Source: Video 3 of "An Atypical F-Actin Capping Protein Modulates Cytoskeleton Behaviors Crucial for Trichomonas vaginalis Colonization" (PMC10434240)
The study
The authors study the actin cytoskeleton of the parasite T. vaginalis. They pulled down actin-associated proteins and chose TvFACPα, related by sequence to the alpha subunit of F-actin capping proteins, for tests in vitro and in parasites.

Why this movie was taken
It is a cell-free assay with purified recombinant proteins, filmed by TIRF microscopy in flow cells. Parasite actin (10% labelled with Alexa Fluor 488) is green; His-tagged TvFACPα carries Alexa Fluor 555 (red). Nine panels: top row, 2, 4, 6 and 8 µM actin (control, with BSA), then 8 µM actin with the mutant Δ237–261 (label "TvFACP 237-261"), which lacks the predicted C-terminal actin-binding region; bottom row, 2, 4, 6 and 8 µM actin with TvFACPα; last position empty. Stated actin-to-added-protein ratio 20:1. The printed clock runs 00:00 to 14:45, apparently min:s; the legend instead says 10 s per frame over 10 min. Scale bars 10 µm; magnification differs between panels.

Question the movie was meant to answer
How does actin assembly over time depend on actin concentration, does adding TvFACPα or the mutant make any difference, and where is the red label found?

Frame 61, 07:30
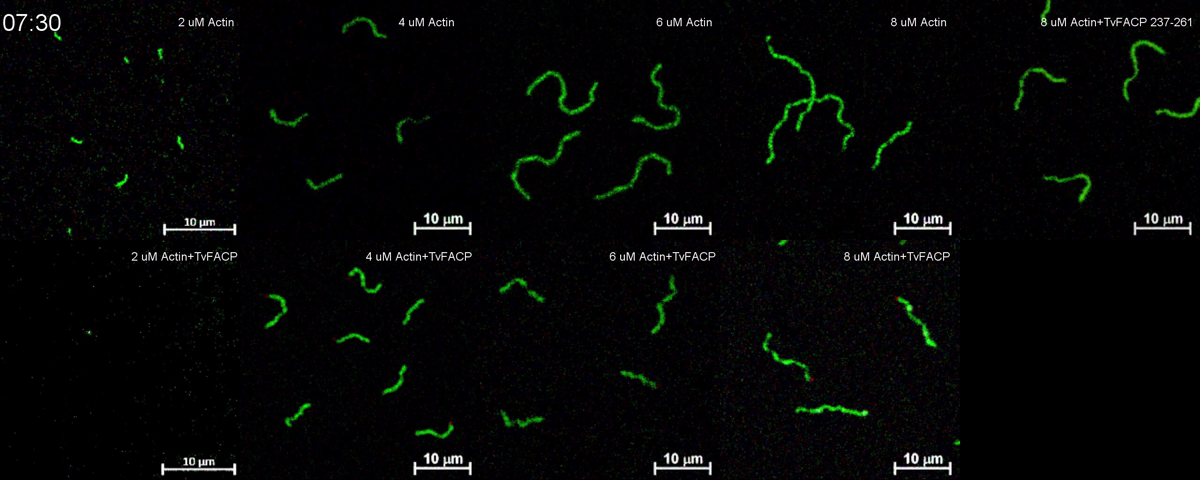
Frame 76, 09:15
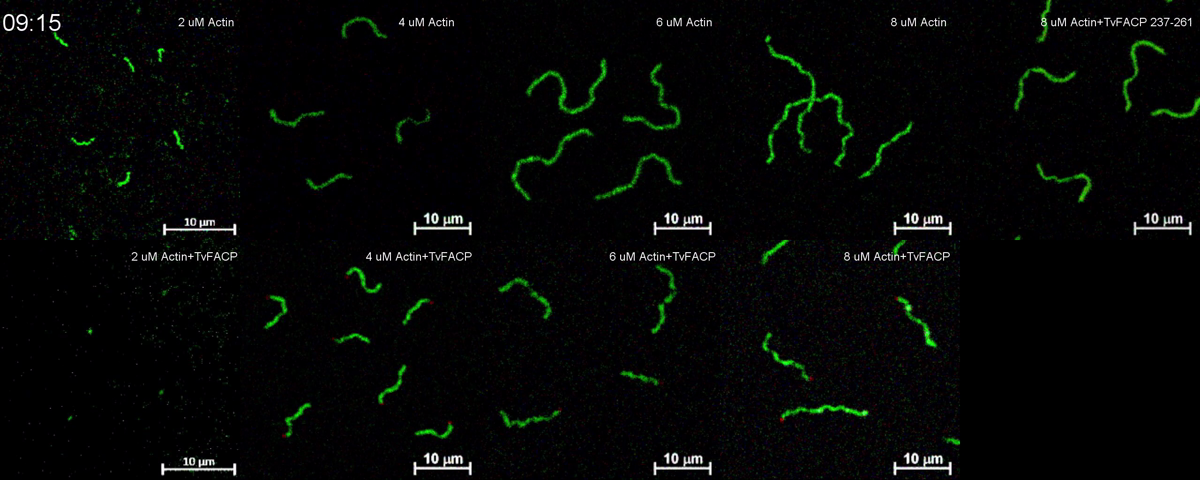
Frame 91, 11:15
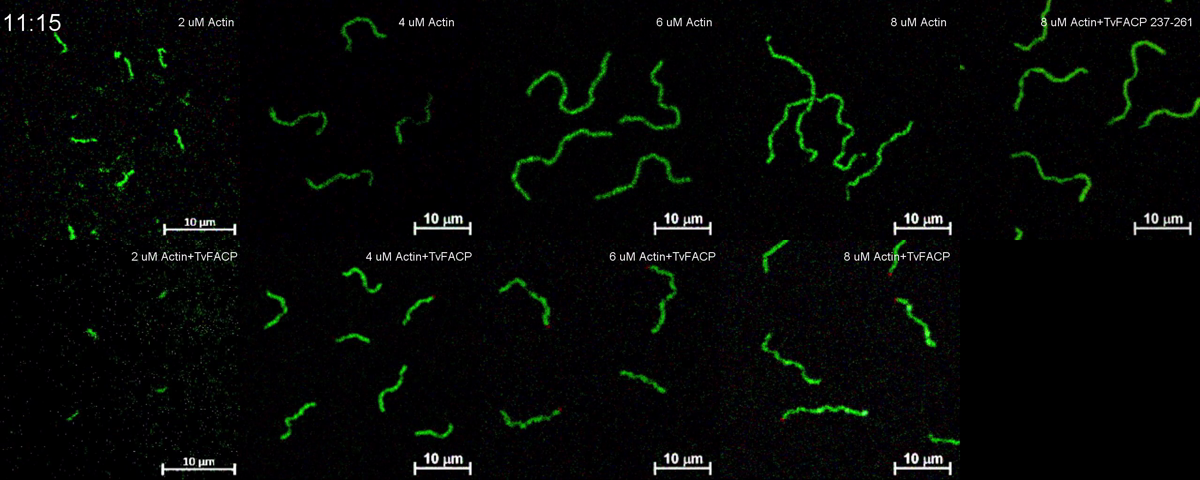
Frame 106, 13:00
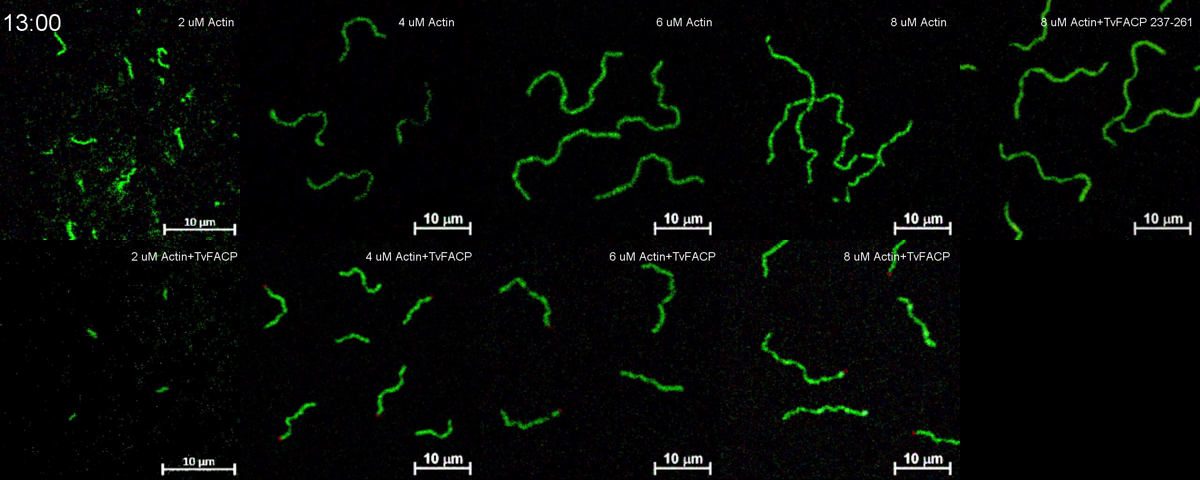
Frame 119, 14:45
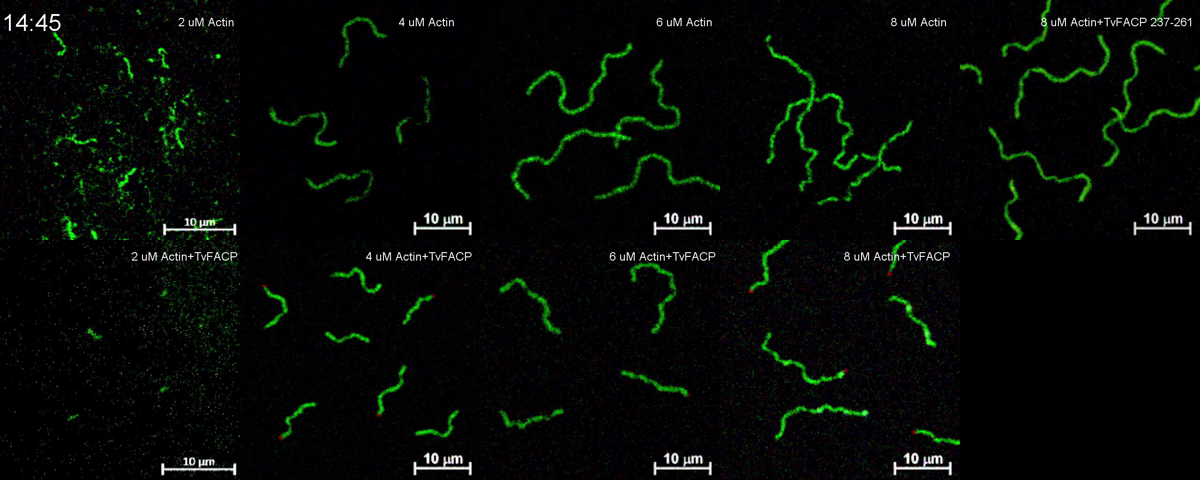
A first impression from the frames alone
TvFACPα marks the growing tip in repeated stop, release, growth and stop cycles. Seen: one tip loses label at about 06:15, lengthens, stops when label returns at about 08:30-08:45, and stays still. The filament at the top edge is labelled and still from about 11:30 to 12:30, loses visible label at 13:00, grows by 14:15-14:45 and is labelled again at its new tip. Known: conventional αβ capping protein leaves barbed ends very slowly. Inference: an α-type subunit added without a β partner works as a weak, reversible brake on the growing end, possibly as a homodimer. Ends look free for a substantial part of the time although the added protein is in the 0.1-0.4 µM range, which would imply much weaker binding than classical capping.

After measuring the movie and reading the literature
Parasite capping protein reversibly stops growing actin tips
In one cell-free movie, a labelled parasite protein appeared 43 times on the growing tips of 17 actin filaments; growth all but stopped while it was there, and after 32 of the 34 departures seen the tip grew again before the label returned.

The observation is real. I treated the film as 60 images at 15 s and followed 17 filaments with TvFACPα, nine with actin alone and three with the mutant. Kymographs show a staircase: the tip advances, a red spot appears, the tip stops, the spot vanishes, and the tip advances again. I counted 43 red episodes; 15 of 17 filaments had at least two. Labelled tips advance 0.03-0.05 µm/min and unlabelled tips 1.07-2.02, a contrast not reached in 5,000 time-shifted controls. Growth falls in the interval in which label arrives and returns just after it leaves. After 32 of 34 releases the tip grew before label returned. The long 8 µM filament does not stay still to the end, as first reported: it loses label at 13:00 and grows again.

Some measurements cut the other way. One release had no regrowth before relabelling, and one was borderline. Four episodes advanced by 0.35-0.70 µm. Seven arrivals came on ends that were already slow. Red spots also lie along some 8 µM filaments, where my measure cannot tell side-bound label from crosstalk. Actin alone also pauses.

The interpretation is partly supported. Reversible arrest coincident with label is seen. Gradual bleaching and tip crosstalk do not explain it. Weak binding is inferred: a bound time of about 3 min is perhaps 14-fold shorter than for classical capping protein, and arrival is several hundred-fold slower, if all added protein is free and active. A homodimer is untested, and no polarity marker or dye control exists.

The core is already in the source paper, which reports transient barbed-end detection repressing elongation, shows two red plateaus in Fig. 4D kymograph II, and discusses the α subunit acting alone and the Plasmodium homodimer. Fig. S6 could not be displayed, only its legend. What is left as new is quantification.

The paper also says assembly slows regardless of end binding. Whole-movie free-end rates are 85-96% of control, but time-matched ones are not consistent: free ends at 6 µM are slower early (2.00 v 2.85, four filaments each) and faster late, and the mutant panel is slow too. I therefore do not claim that free ends are normal. Near-constant arrival frequency while TvFACPα doubles hints at buffering by G-actin, but one field per condition makes it only a lead. Varying TvFACPα at fixed actin would decide it.

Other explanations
1. Bleaching or blinking of a cap that stays: contradicted by regrowth after 32 of 34 losses. It remains possible for the 4F_g gap. About 3% as the main cause.
2. Label binding ends already stalled by surface sticking: about 6%. Against: mean growth is 1.84 µm/min in the interval before the arrival interval. For: 7 of 43 arrivals were on slow ends, and actin-only filaments also pause without label (12 pauses of at least 1 min in about 120 min).
3. TvFACPα additionally slows unlabelled ends (the paper's second mechanism): NOT excluded. Whole-movie free rates against actin alone look close (1.06/1.25, 1.94/2.02, 2.01/2.18 µm/min), but 4 µM differs (p 0.03, 7 v 3). Matched for time, free ends at 6 µM before 7.5 min are slower (2.00 v 2.85; all 4 below all 4 controls) and at 4 µM after 7.5 min also (0.77 v 1.37); 6 µM later is faster (1.91 v 1.25), and 8 µM is close (2.74 v 2.83, 1.66 v 1.75). The mutant panel, with no tip label, is also slower than actin alone (1.81 v 2.18), so panels vary anyway.
4. Green-to-red crosstalk: fails for tips, where red exceeds green. It may explain interior red spots; side binding there is not excluded. Mutant filaments have R/G 0.25 against 0.12-0.17 elsewhere, unexplained.
5. Unlabelled caps: dark pauses are no more frequent than in actin alone (9 in about 112 free min against 12 in about 120), so not a large share.

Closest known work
Nearest: PMC10434240 (source, opened): the same event, transient end binding with arrest, in words and one kymograph. Left as new: counts (43 episodes, 17 filaments), dwell and free times, and label-split growth rates, i.e. quantification of a reported effect.
PMC8821504 (opened in part): Plasmodium CPα homodimer changes actin kinetics without changing critical concentration. Same: α-only protein. Differs: bulk and structural data in the passages read.
PMC4660045 (opened in part): labelled CP halts ends, and growth usually resumes (24 of 36) when CP leaves a CP-formin complex. Differs: fast release there needs formin.
PMC4660058 (opened in part): CP alone leaves very slowly.
PMC11117073 (opened in part): IQGAP1 causes about 20 s pauses and lowers mean elongation. Same pause-and-resume; a different protein.
PMC2897767 (opened in part): CP release half-time about 30 min.
One Trichomonas search listed no other paper on this.

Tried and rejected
- Claim that free ends grow at normal speed: weakened; time-matched rates disagree in direction.
- Dwell lengthening with time: release 0.48/min before 7.5 min, 0.25/min after, p 0.075; first v second dwell p 0.07. Not established.
- Bleaching: no consistent intensity decline.
- Label at the non-growing end: none by red minus green, but red-channel spots at some bases and interiors cannot be scored by it.
- Raw red intensity at growing tips was inspected by eye only, not measured; dim label under bright green could be missed.
- Dark pauses as unlabelled caps: equally common in actin alone.
- 8F_b excluded from free-rate comparisons (panel text overlaps it); 2 µM panels not traced (too short).
- Correction: an earlier draft said 13 of 17 filaments had repeat episodes and that every release was followed by regrowth; the counts are 15 of 17 and 32 of 34.

